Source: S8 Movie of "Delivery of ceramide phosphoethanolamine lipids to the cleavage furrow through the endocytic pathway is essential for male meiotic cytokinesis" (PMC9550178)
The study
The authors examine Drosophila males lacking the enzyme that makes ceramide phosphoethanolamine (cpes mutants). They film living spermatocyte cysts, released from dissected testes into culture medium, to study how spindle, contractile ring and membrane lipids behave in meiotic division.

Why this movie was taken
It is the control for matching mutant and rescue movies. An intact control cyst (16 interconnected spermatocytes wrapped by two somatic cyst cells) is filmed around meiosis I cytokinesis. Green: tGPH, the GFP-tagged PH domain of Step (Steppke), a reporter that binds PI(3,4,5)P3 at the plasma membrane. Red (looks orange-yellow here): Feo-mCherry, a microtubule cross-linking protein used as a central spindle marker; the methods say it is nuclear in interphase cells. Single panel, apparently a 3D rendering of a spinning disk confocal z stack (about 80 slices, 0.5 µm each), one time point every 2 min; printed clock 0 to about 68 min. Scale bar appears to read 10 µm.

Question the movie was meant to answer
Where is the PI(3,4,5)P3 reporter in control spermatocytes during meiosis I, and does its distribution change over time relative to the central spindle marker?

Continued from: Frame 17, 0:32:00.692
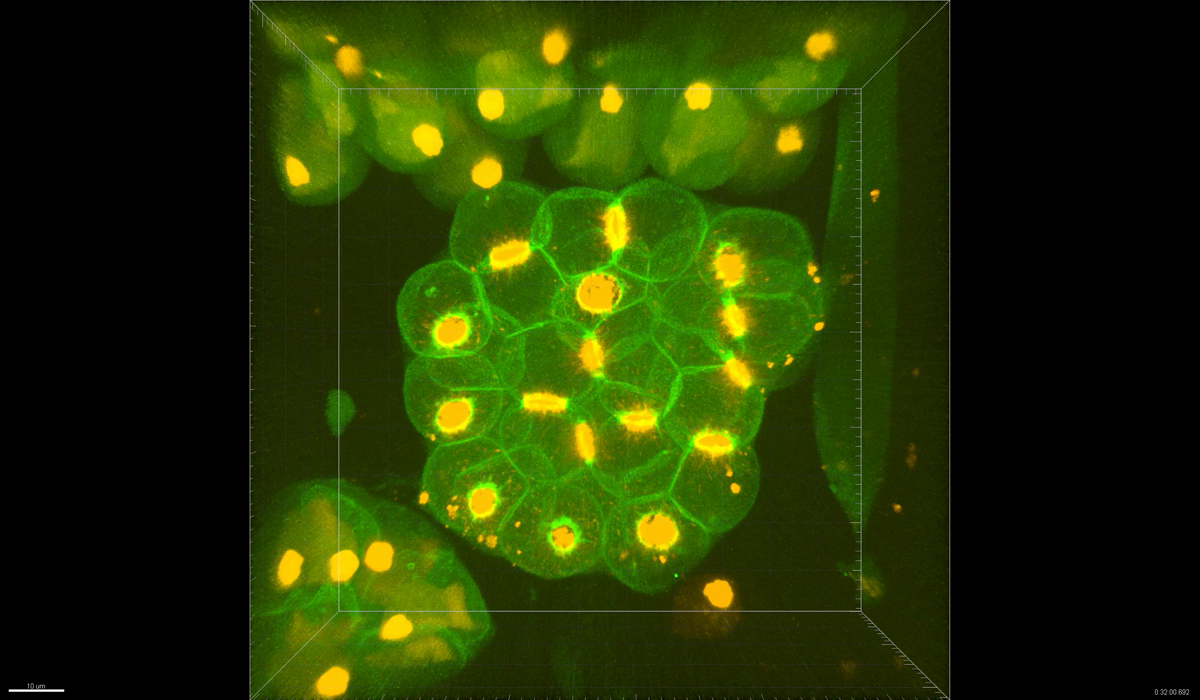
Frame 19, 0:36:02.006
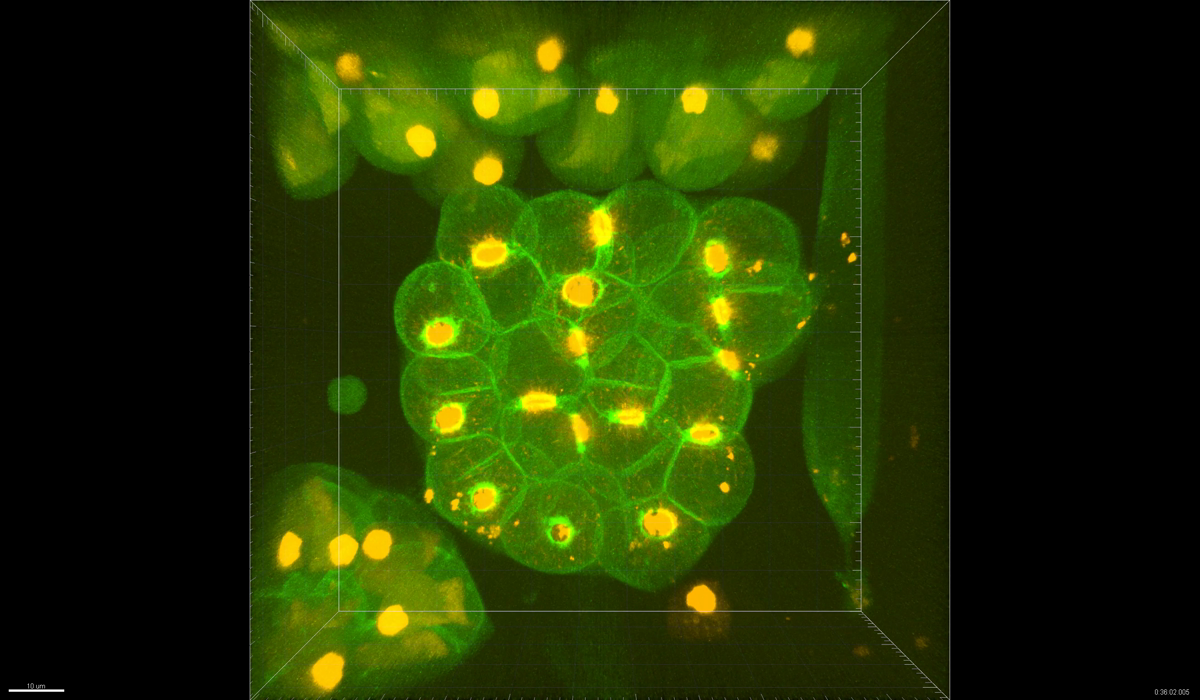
The cyst is nearing the narrow-waist stage, and its furrow membrane is now conspicuously tGPH-rich. Side-view bands have bright tGPH patches at one or both ends, where furrow tips press against the central spindle, often broader than nearby contacts; the brightest furrow membrane is about a fifth brighter than the brightest contacts. Because these furrows are seen in profile, the end-on collars are harder to dismiss as a viewing effect, so enrichment at the equator is now clear. Folded or newly added membrane could still concentrate the reporter without extra PI(3,4,5)P3 synthesis, and poles remain labelled.

Constriction continues without a clear pause: most midzones lose about 15-20% of their width in four minutes. In the lower middle leader, tGPH now forms a compact ring around a small Feo core, with a gap between them. Bundles there may be disassembling as the waist approaches the size of a cytoplasmic bridge. Male germ cells normally keep such bridges as ring canals, but stabilization is not yet shown.

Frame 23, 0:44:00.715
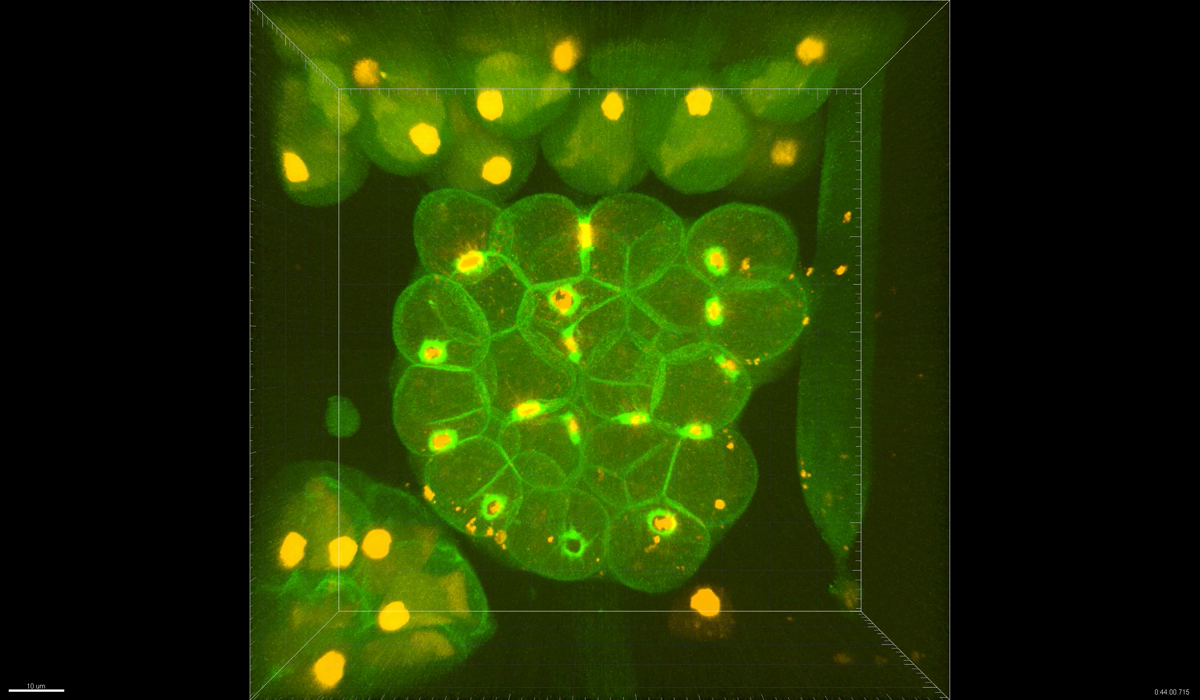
The cyst is moving from constriction into central spindle disassembly, led by the lower middle cell. Its Feo core fades piece by piece and is essentially gone by about 42 minutes, leaving an open tGPH-lined ring. That ring still narrows a little until about 40 minutes and then holds at roughly 3 µm across through 44 minutes, so constriction has probably stopped there, as expected for a nascent ring canal. Longer persistence would make this firmer.

Other cells follow. End-on Feo cores keep shrinking and several develop holes, while side-view bands shorten, dim and lose much of their poleward fringe. Microtubule bundles are probably disassembling, although Feo release alone would look similar. Neighbouring midzones clear at very different times and interphase nuclei stay bright, which together argue against bleaching as the main cause, though those nuclei are too bright on the display to show mild loss.

tGPH is now at its strongest in thick collars at the waists, the brightest about a third brighter than the brightest cell contacts, even where Feo has vanished, so a Feo-rich midzone is not needed to keep the reporter there. Polar membranes and contacts remain labelled. Local PI(3,4,5)P3 enrichment and folded bridge membrane both remain possible.

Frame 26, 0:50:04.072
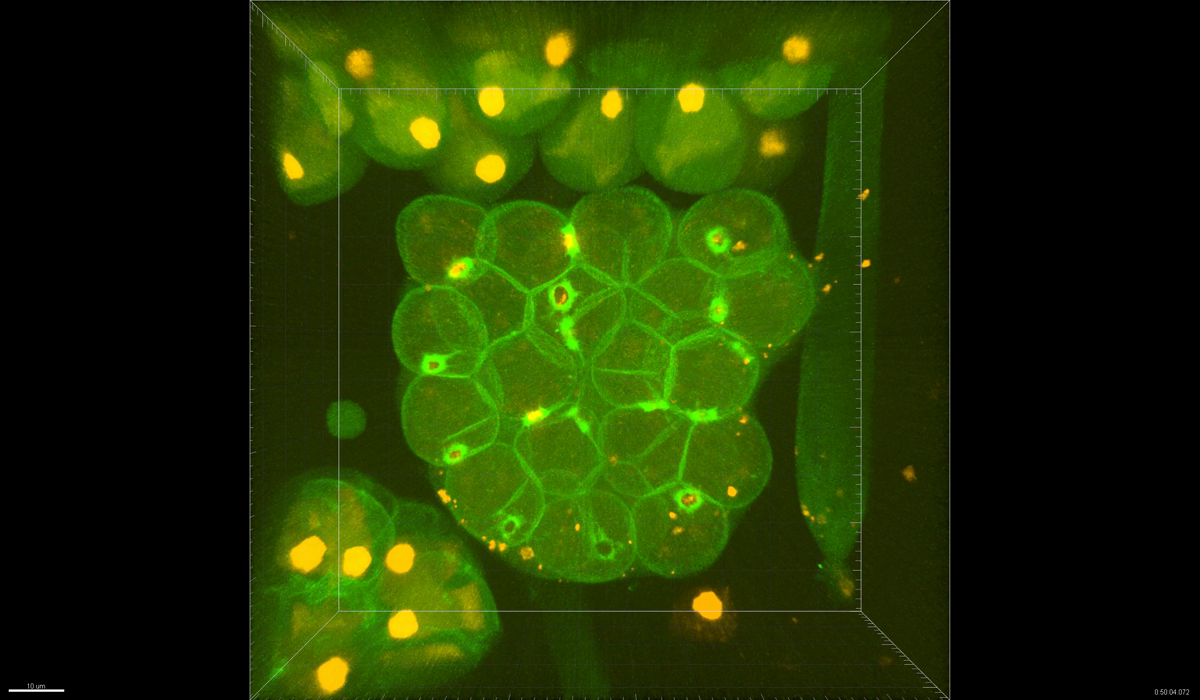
The cyst is now in widespread central spindle disassembly, while its narrow waists persist as open bridges. Feo dims step by step over six minutes. The lower-left leader joins the lower middle cell in having an essentially empty ring, and several side-view midzones towards the right keep only traces. The upper and central-left bands retain compact Feo, so clearance is staggered. In the central end-on cell, Feo survives mainly along the ring's inner edge around a hollow centre, suggesting that interior bundles disappear first there.

The lower middle ring has stayed open and the same size, roughly 3 µm across, for about eight minutes after losing its core. This strengthens the case for arrested constriction and a nascent ring canal, although no canal component is labelled.

tGPH behaves differently in leaders and followers. In most cells it stays concentrated in thick, ragged collars as Feo disappears, now dominating former side-view bands, so PI(3,4,5)P3-bearing bridge membrane outlasts the midzone. In the two leaders the collars have begun to fade; the lower middle one is already about a third dimmer than at 44 minutes although its ring has not changed size. Enrichment there is lost within minutes of the ring emptying, without any widening of the bridge. Folding could still contribute. Poles and contacts stay labelled.

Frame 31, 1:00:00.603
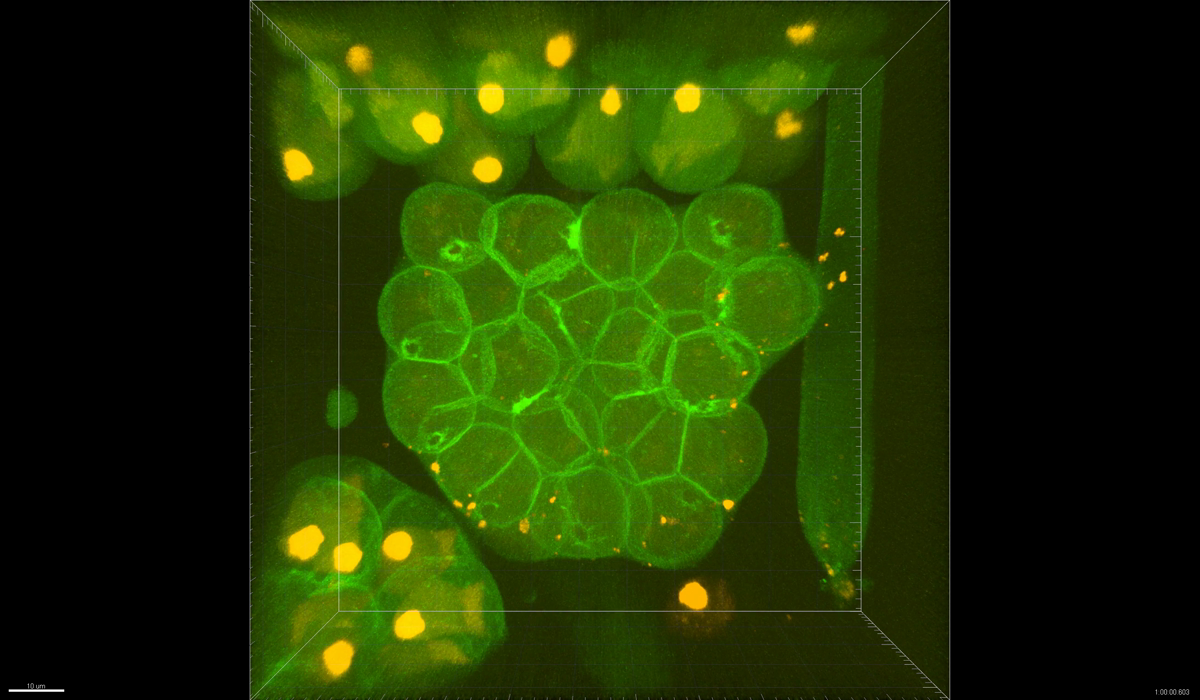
The cyst is finishing meiosis I cytokinesis by clearing its central spindles and then relaxing the tGPH-rich waists. Feo has left almost every midzone, including the upper and central-left bands that held out longest. It has not visibly gathered in daughter nuclei, while interphase neighbours keep bright nuclear Feo, so these daughters have probably not returned to an interphase-like state.

The collars thin and break up, first in the two lower leaders and then in no strict order. The leaders' rings fade to faint loops, still partly open, more than fifteen minutes after the lower middle one emptied. The large lower and central collars, which furrowed later, are lost from view or reduced to fragments by about 58-60 minutes, whereas the two left-hand rings and the upper-left collar remain open. Loss of enrichment therefore is not set simply by when furrowing began, although some rings may only have tilted out of view.

Daughters press together along broad, textured tGPH sheets, suggesting that collar membrane spreads into the new contacts, although PI(3,4,5)P3 turnover could also lower the signal. Contacts away from the waists stay as bright as before, so the loss is local rather than general bleaching. The waist enrichment that outlasted Feo therefore looks transient, though several bright patches remain without it.

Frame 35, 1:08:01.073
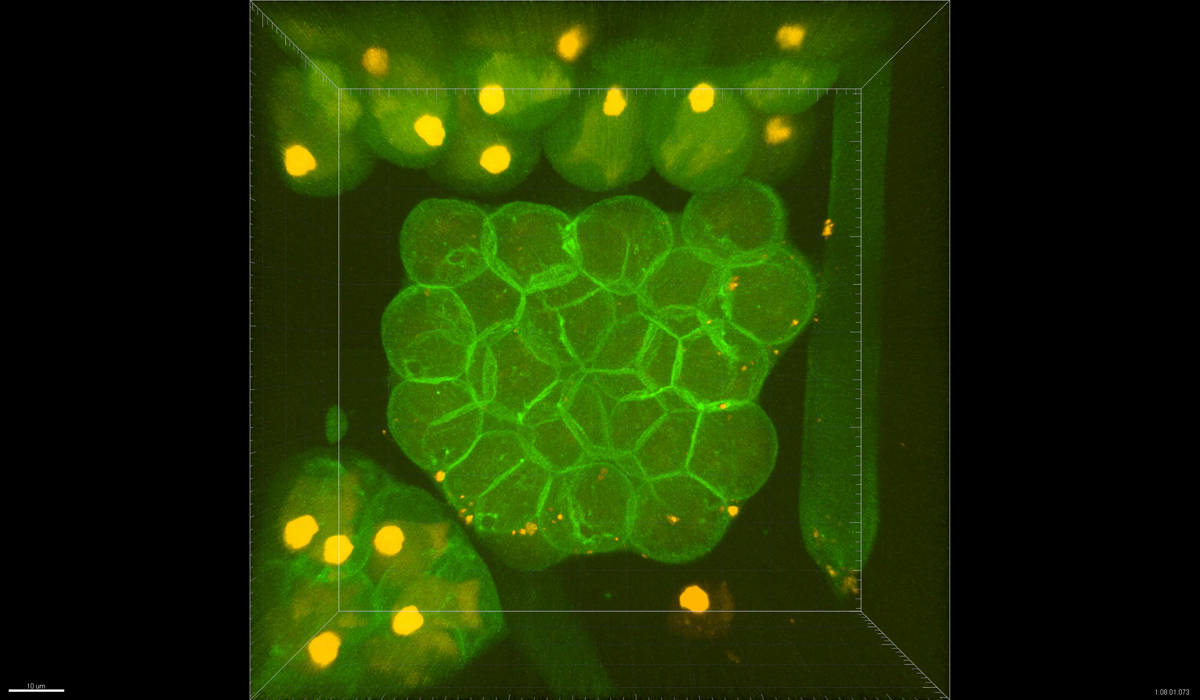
The daughter cells are dismantling the last tGPH-rich collars, and the reporter is returning towards an even distribution over the plasma membrane. The upper-left collar thins over eight minutes from a thick wall around a small hole to a fine loop with a wider opening but similar outer size. The bright patch at the upper contact loosens into a mesh, and the central one shrinks to a thin line. Other contacts keep their brightness, so bleaching is not the main cause. Folded waist membrane is probably smoothing out, although PI(3,4,5)P3 turnover or reporter release would also dim it.

Open loops outlast the enrichment in some cells: the upper-left cell and the lower-left leader still show one at the end. The lower middle loop is clear until about 64 minutes and then merges into a mesh of membrane, and those in the two left-hand cells become faint or incomplete. Bridges can apparently survive after their collars fade, though continuity is not tested.

Feo stays absent from former midzones and shows no compact nuclear signal. In this control, tGPH therefore covers the surface throughout, accumulates at late furrows, and largely disperses after the central spindle disappears.

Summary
Sixteen linked spermatocytes divide nearly together, each assembling a central spindle while its equator is drawn inward, presumably by the unlabelled actomyosin ring. At 0 min Feo lies on fine streaks, with two neighbouring cells ahead. By 12 min Feo forms equatorial bands or end-on discs in most cells, and the leaders have begun to narrow. By 18 min all 16 have ordered midzones, and furrowing then proceeds largely in parallel. Waists become narrow at about 36–44 min as Feo bundles compact, then fade; the first ring stops narrowing at about 40 min, roughly 3 µm across, and empties by about 42 min. Almost all midzone Feo is gone by 60 min.

tGPH covers the plasma membrane throughout. It follows furrows inward, becomes slightly brighter there than at contacts from about 18–22 min, is strongest in thick waist collars at about 44–50 min, outlasts Feo, and largely disperses by 68 min; the leaders' collars already fade by 50 min. Daughters remain separated by membrane without visible furrow regression. Small loops in several cells suggest ring canals, but neither canal components nor cytoplasmic continuity were tested here. In the paper's control with tagged myosin light chain, small myosin rings remain after Feo leaves, which fits.

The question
The movie largely answers where the reporter is: over the whole plasma membrane, including poles and contacts (0 min), on furrow membrane beside Feo (12 and 28 min), and concentrated around narrow waists (44 min). Its distribution therefore changes: a broad surface signal gains furrow enrichment, about a tenth above the brightest contacts at 22 min and about a third at 44 min on a display that saturates, which largely disperses after Feo clears (60 and 68 min). tGPH does not visibly accumulate when midzones first form, and its collars do not require abundant Feo to persist.

The movie alone does not establish that PI(3,4,5)P3 per membrane area rises, because folded, added or edge-on membrane could brighten the collars and no second membrane marker is present. The paper's matching control with a PI(4,5)P2 reporter helps: its waists narrow around Feo in the same way, yet its furrow membrane stays no brighter than contacts. Membrane packing alone is therefore an unlikely full explanation, although that is a different reporter in another cyst.

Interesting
1. Feo clears unevenly: several cores hollow out, and the central end-on cell keeps Feo along its rim at 50 min. Interior bundles may disassemble before peripheral ones. Moderately sure for those cells; test with tubulin and Feo together at higher resolution, plus photobleaching to separate bundle loss from Feo release.

2. The leaders are adjacent, and later cells constrict about as fast once started. A mitotic-exit signal might spread through cytoplasmic bridges, setting onset but not speed. The stagger is clear, the spreading speculative; map bridges and timing across many cysts with a Cdk1 activity sensor, then sever bridges by laser.

3. Late collars are thick and ragged, then fade while some bridges keep their size. They may combine local PI(3,4,5)P3 with folded membrane that is later redistributed. The change is clear, the balance uncertain; image tGPH and a neutral membrane marker in the same cell with and without PI3K inhibition, and use electron microscopy to look for folds.

